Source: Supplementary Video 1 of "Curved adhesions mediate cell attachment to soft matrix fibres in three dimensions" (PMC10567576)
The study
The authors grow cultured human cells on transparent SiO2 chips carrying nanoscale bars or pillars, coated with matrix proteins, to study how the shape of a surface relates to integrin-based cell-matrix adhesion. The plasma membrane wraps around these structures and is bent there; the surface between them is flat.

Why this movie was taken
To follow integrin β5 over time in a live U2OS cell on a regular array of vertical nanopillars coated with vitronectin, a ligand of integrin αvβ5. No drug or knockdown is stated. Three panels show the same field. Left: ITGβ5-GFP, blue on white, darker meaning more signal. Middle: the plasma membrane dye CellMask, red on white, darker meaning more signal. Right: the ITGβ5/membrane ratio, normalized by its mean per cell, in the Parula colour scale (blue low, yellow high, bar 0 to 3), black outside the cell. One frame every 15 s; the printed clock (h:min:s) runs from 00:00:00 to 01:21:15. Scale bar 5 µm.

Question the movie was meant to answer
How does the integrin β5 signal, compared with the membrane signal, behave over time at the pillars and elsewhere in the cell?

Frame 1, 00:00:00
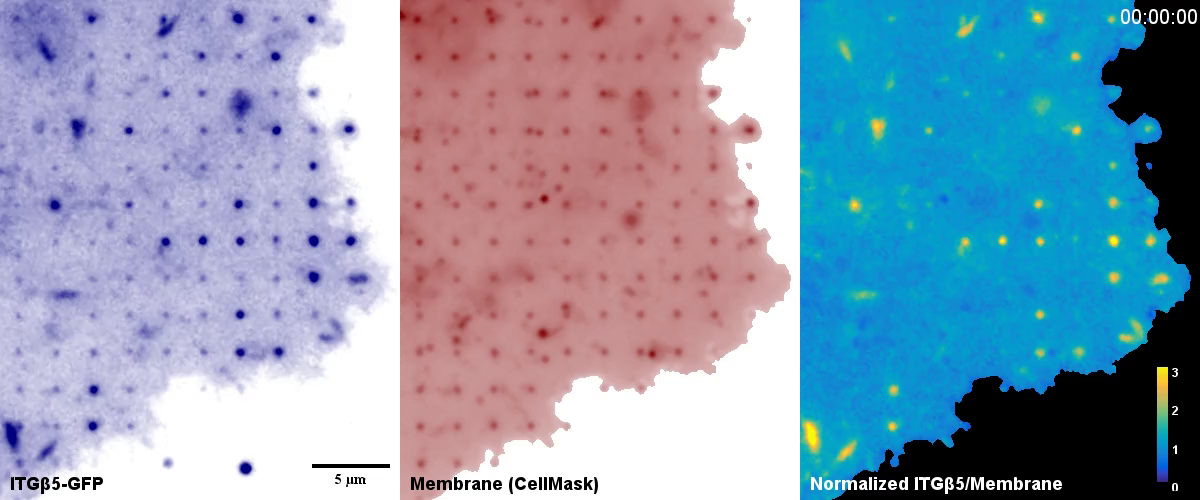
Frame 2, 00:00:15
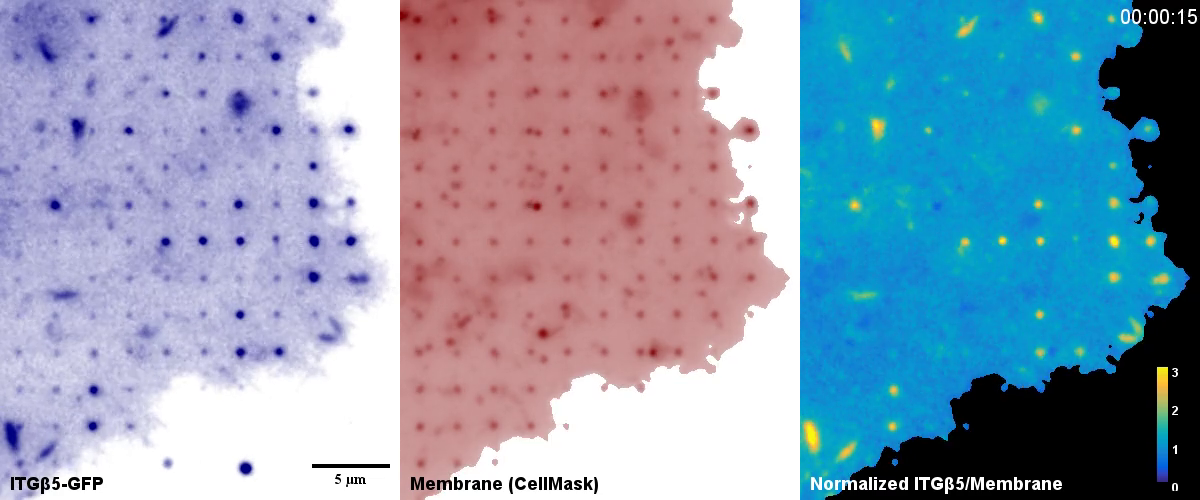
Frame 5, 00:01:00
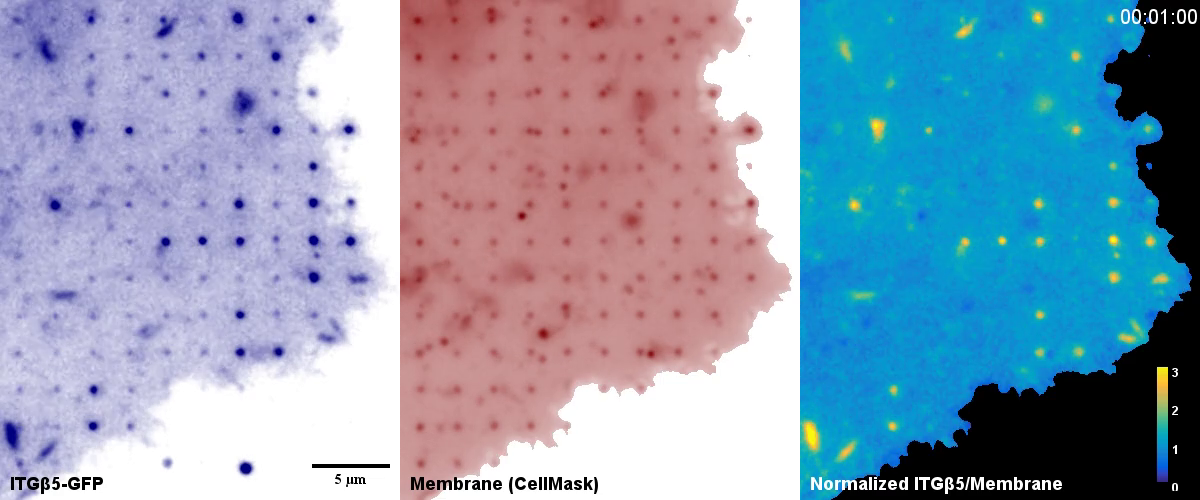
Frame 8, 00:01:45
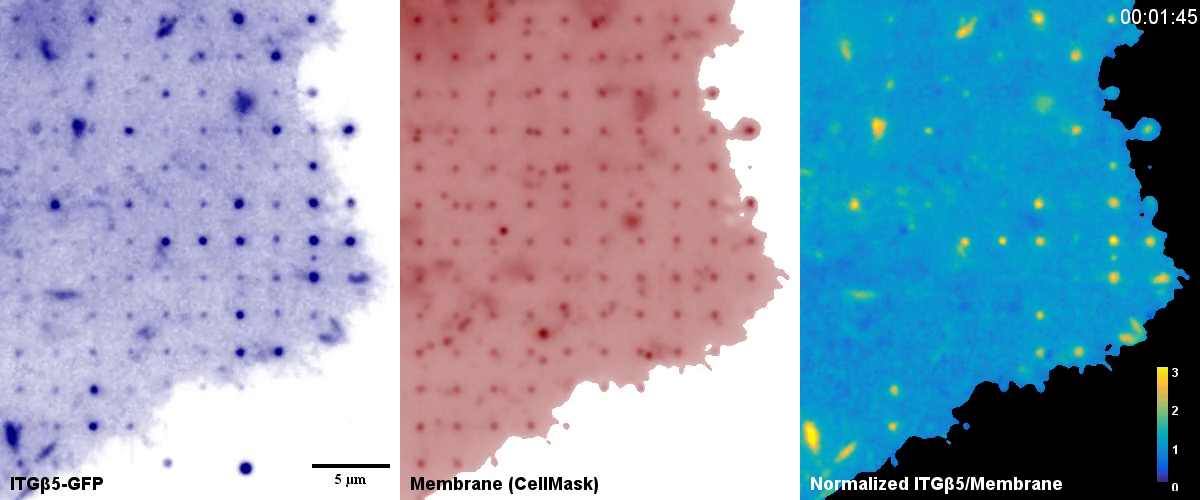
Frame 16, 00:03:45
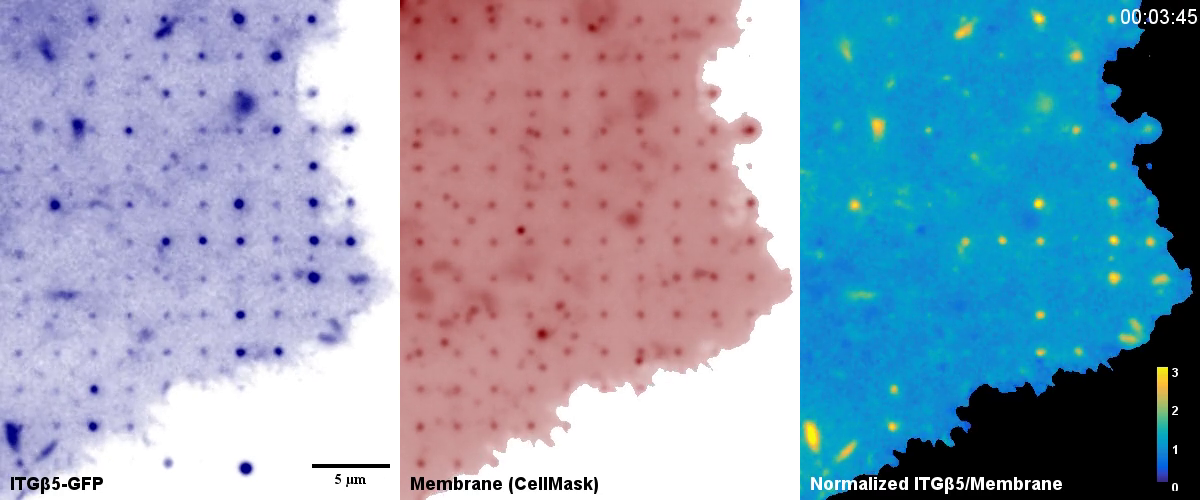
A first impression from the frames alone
Pillar clusters change in intensity but stay compact, whereas flat adhesions elongate. Seen: in the same lamella and over the same time, pillar clusters remain round, pillar-sized spots even when β5 rises strongly, while flat patches lengthen and broaden (tip patch from about 1.1 to 2.7 µm). Inference: pillar clusters may be capped by the area of bent membrane and may not undergo the directional, actin-driven growth expected of focal adhesions. A diffraction-limited spot could hide small shape changes.

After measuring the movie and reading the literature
Most pillar integrin spots stay small; flat patches vary
In one cell, most integrin spots at nanopillars (20 to 24 of 29, depending on the measure) stayed as small as the microscope can show while their brightness changed, and about half of the flat patches (6 of 13) lengthened, a difference too weak to count as a rule and too poorly resolved to show what limits the spots.

The tests that would decide the cause (contractility inhibition, pillar size, super-resolution over time) cannot be run on these movies, and the direct comparison of the two groups did not reach significance.

Integrin β5 makes round spots where membrane wraps pillars and patches on the glass between them. The first reader saw spots change brightness but not shape while patches lengthen. With one rule for both groups in this one cell, 6 of 13 flat patches and 5 of 29 pillar spots lengthened by more than 15% (p = 0.066). A second measure checks of 29 pillar spots longer. So the contrast is a tendency.

Most pillar spots did stay compact. Their median width remained about 0.5 µm while each changed brightness by a median 1.6-fold. The clearest riser brightened about threefold without elongating in 41 samples and gained nothing beyond about 0.6 µm. But only 4 of 29 spots brightened clearly, and one of those spread to 0.93 µm with the membrane dye changing shape too. Eight of the nine spots that lengthened by the Gaussian measure were fading. In a second cell 35 of 39 spots did not lengthen, but only two brightened.

The flat half is weaker. Six patches lengthened, seven did not. The quoted tip-patch growth, 1.1 to 2.7 µm, is not reproduced: at half maximum it goes from 1.30 to 1.36 µm, although its area rises by 27%. Most of its apparent late growth is a separate streak that merges, and it touches a pillar site. In the second cell the two flat patches only fluctuated.

The main limit is optical. Pillar spots are as small as an immobile spot outside the cell. Synthetic segments of 0.3 µm were hidden and those of 0.5 µm visible. Growth along the upright pillar would not be seen; the paper's expansion images show β5 extending in z. What is seen is that long outgrowths are uncommon. A cap, and its link to actin or force, are untested.

The paper already plots spots assembling and fading as round dots in this cell, with narrow kymograph tracks and similar tracks for the second movie. It reports no vinculin, no thick stress fibres and lower tension on a high-force talin sensor at pillars. Flat ligand dots of 500 nm or less also keep adhesions dot-like, and U2OS focal adhesions elongate along actin bundles. What is left is a count with exceptions: an ordinary, expected case.

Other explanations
1. Cap set by bent-membrane area (first reader): about 20% as a contributing cause. For: β5 follows curvature on bars; no gain beyond 0.6 µm at one riser. Against: one pillar size, spots unresolved, riser plateau at or near display saturation, (165,92) spreads. The needed test (cluster size vs curved area over time) cannot be run on these movies.

2. No actin-driven directional growth at pillars: about 40% as a contributing cause. For: the paper's vinculin, stress-fibre and tension data. Against: adhesions on flat ligand dots of 500 nm or less stay dot-like although they contain vinculin, so geometry can suffice. The needed test (myosin/ROCK inhibition) is absent.

3. No real difference in growth between the two groups, only different starting sizes and resolution: about 35%; p = 0.066 does not exclude it.

4. Saturation or display artefact: about 10% for compactness; clipped fits and the unsaturated risers (91,351), (128,425) give similar sizes. It does inflate half-max lengths of the brightest riser.

5. Membrane shape change or retraction: explains some pillar exceptions ((165,92), (350,129), (55,203), (350,203)), not all.

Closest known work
Nearest: PMC10567576 (source, opened): round assembly and disassembly at pillars in this same cell (Extended Data Fig. 3d, Fig. 2f). Left as new: only the counts of sites that do or do not lengthen, including the pillar exceptions.

PMC3181263 (opened at passages): on RGD-gold squares of 500 nm or less, vinculin adhesions are dot-like and non-polarized; at 1 µm they gain centripetal tails; on plain RGD they reach several µm. Same: small adhesive sites keep clusters compact. Differs: flat ligand islands, passivated surroundings, fixed fibroblasts.

PMC3726642 (opened at passages): U2OS focal adhesions elongate along actin bundles, needing a minimum of myosin activity. Same: flat-patch lengthening. Differs: paxillin, no pillars.

PMC12302533 (opened at passages): says adhesion complexes on nanobars and nanopillars differ from focal adhesions; no shape dynamics in the passages read.

PMC10920918, PMC10225744 (not opened): other β5 adhesion types.

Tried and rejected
- My first draft said only three flat patches failed to lengthen. Counting all 13 with one rule gives 7 that did not, so the contrast was narrowed.
- First lattice fits with a 12 px window pulled in neighbours; repeated with 8 px.
- Seven lattice sites on flat patches or with failed fits were excluded from the 29.
- First Video 2 run misread the scale bar and included labels; redone. A check counts 40 strong sites and a check counts 39 because different frame blocks were used.
- Fixed-threshold pillar widths grow with brightness (0.54 to 1.42 µm): against compactness if taken at face value, but explained by blur, since clipped fits do not show it.
- Log-amplitude vs log-length rho -0.19: repeated blocks, p not used.
- Membrane spot sizes (593 nm) are noisy from vesicles, not used as floor.
- A search on post-limited adhesions found nothing closer.

